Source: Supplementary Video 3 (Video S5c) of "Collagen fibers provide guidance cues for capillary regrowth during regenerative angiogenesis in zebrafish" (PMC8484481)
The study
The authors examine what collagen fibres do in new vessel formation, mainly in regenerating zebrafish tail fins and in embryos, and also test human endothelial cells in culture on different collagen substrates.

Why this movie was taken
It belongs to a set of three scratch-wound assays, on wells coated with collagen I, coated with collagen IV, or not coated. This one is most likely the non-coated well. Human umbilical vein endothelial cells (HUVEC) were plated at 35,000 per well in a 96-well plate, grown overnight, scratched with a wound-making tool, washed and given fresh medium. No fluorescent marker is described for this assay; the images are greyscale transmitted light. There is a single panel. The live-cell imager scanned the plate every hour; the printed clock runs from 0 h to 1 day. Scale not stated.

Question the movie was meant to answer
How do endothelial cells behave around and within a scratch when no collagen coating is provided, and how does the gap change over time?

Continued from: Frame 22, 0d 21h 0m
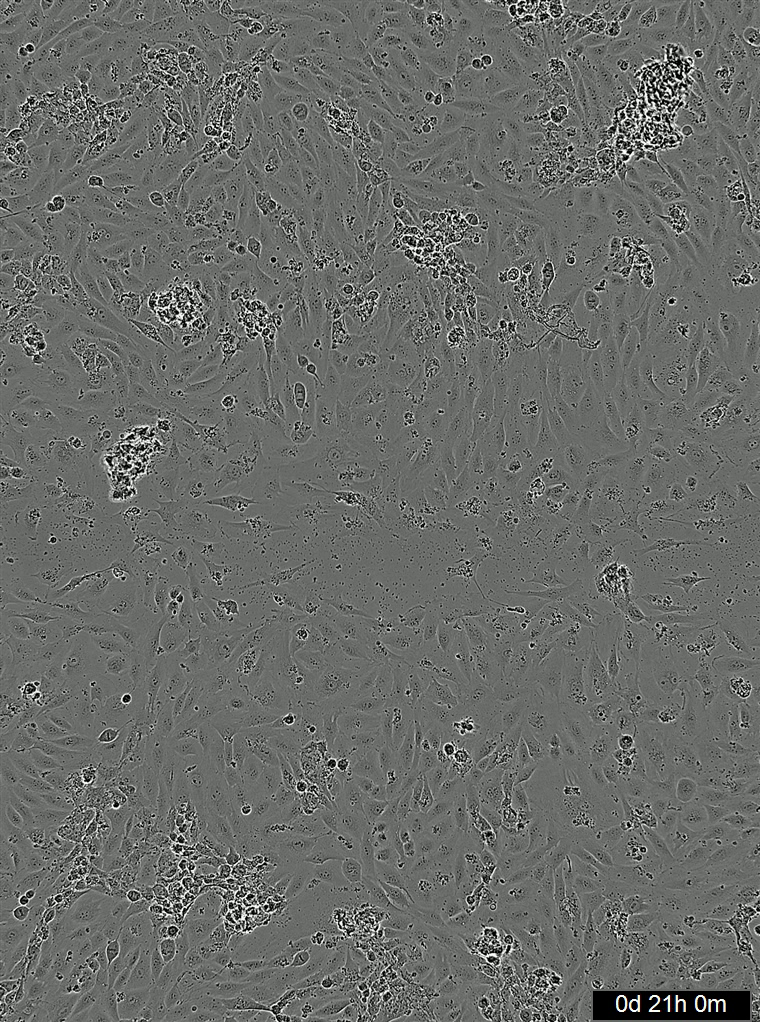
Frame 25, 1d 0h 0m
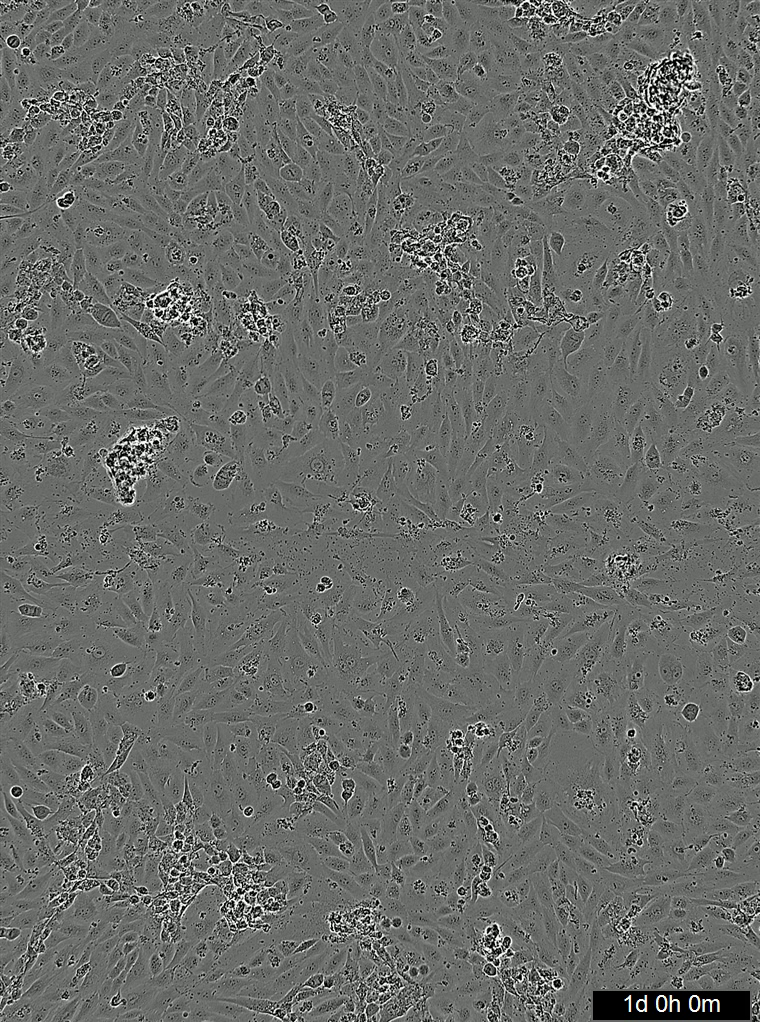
Cells from the two banks now interleave along the wound, so migration has nearly closed it within a day. No open channel remains between the banks, only a middle strip with sparse cells and small bare patches. The lower bank supplies much of this last gain, its flat and spindle cells moving up into the central space. The upper edge gains less there and keeps a long, thin cell stretched along the wound by 23 h, so leader polarity never becomes uniform. Behind it, some aligned spindles look shorter and broader and the streams are slightly less ordered, perhaps because crowding and new contacts relax the forward pull.

The small clump has flattened into a granular patch among neighbours, supporting its incorporation, while the large clump persists. Division is still under way: rounded cells in both banks that were flat an hour ago hold separated bars, as in anaphase.

Adsorbed or secreted matrix therefore probably gives enough grip for closure without collagen. Continuous junctions are not shown, so a restored endothelial barrier cannot be claimed.

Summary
Human umbilical vein endothelial cells probably close a scratch by gripping adsorbed serum proteins and matrix they secrete, pushing out actin-driven lamellae, then hauling their bodies forward by myosin contraction. At 0 h many cells were rounded and the banks patchy. By 1 h many had flattened, so much of the rounding was probably reversible. Lamellae reached into the wound by 3 h, and cell bodies followed by 6 h. About a sixth of the gap was covered by 6 h, a third by 9 h, half by 12 h, nearly four fifths by 18 h and nine tenths by 21 h, a nearly constant pace after 5 h. The front loosened into spindle and fan-shaped cells. From about 13 h followers in part of the upper bank aligned into streams pointing into the wound. By 24 h cells from both banks interleaved, with sparse cells in the middle. Plate-like and separated bars followed by paired flat cells show that cells also divide, but migration appears to be the main cause of closure.

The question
The movie answers this largely. If this is the non-coated well, endothelial cells without a collagen coating still spread, migrate from both banks and nearly close the gap within a day. The 0, 9, 18 and 24 h frames show this best. Cells at the front advance loosely, several lying along the wound, while a few act as isolated migrants inside it, and large clumps persist. The two companion wells, with gaps of similar size, close sooner: half the gap is covered at about 9 h on collagen I, 10 h on collagen IV and 12 h here. That order agrees with the movie legend, which gives closure by 17, 19 and 24 h and reports aggregates only in the non-coated well. Collagen I cells also line up into the wound in both banks by 9 h. With one well each and no scale, these differences are suggestive only. Transmitted light cannot show sealed junctions or separate migration fully from proliferation.

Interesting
1. Both clumps inside the gap released cells: the large one from about 4 h, the small one from about 7 h. The small one became a granular patch by 24 h, while the large one persisted. Clumps may hold viable cells that seed closure. I am fairly sure of the release; nuclear tracking with a viability dye would test how much it contributes.

2. Upper-bank followers aligned into the wound by 15 to 18 h while several leaders ahead lay along it. Direction may therefore come from crowding or junctional tension behind the edge. Alignment was earlier and in both banks on collagen I but weak on collagen IV, so matrix grip may matter too. The pattern is clear, the cause a guess. VE-cadherin blockade, traction microscopy and varied plating density would separate these causes.

3. Fine particles multiplied across the bare gap between 0 and 18 h while many cells became granular. They also accumulated in both collagen wells, so they are not peculiar to bare plastic. They could be apoptotic fragments, shed vesicles or settling debris. The accumulation is clear, its origin uncertain. Annexin V, a caspase reporter and membrane labelling, with and without medium changes, would help identify them.

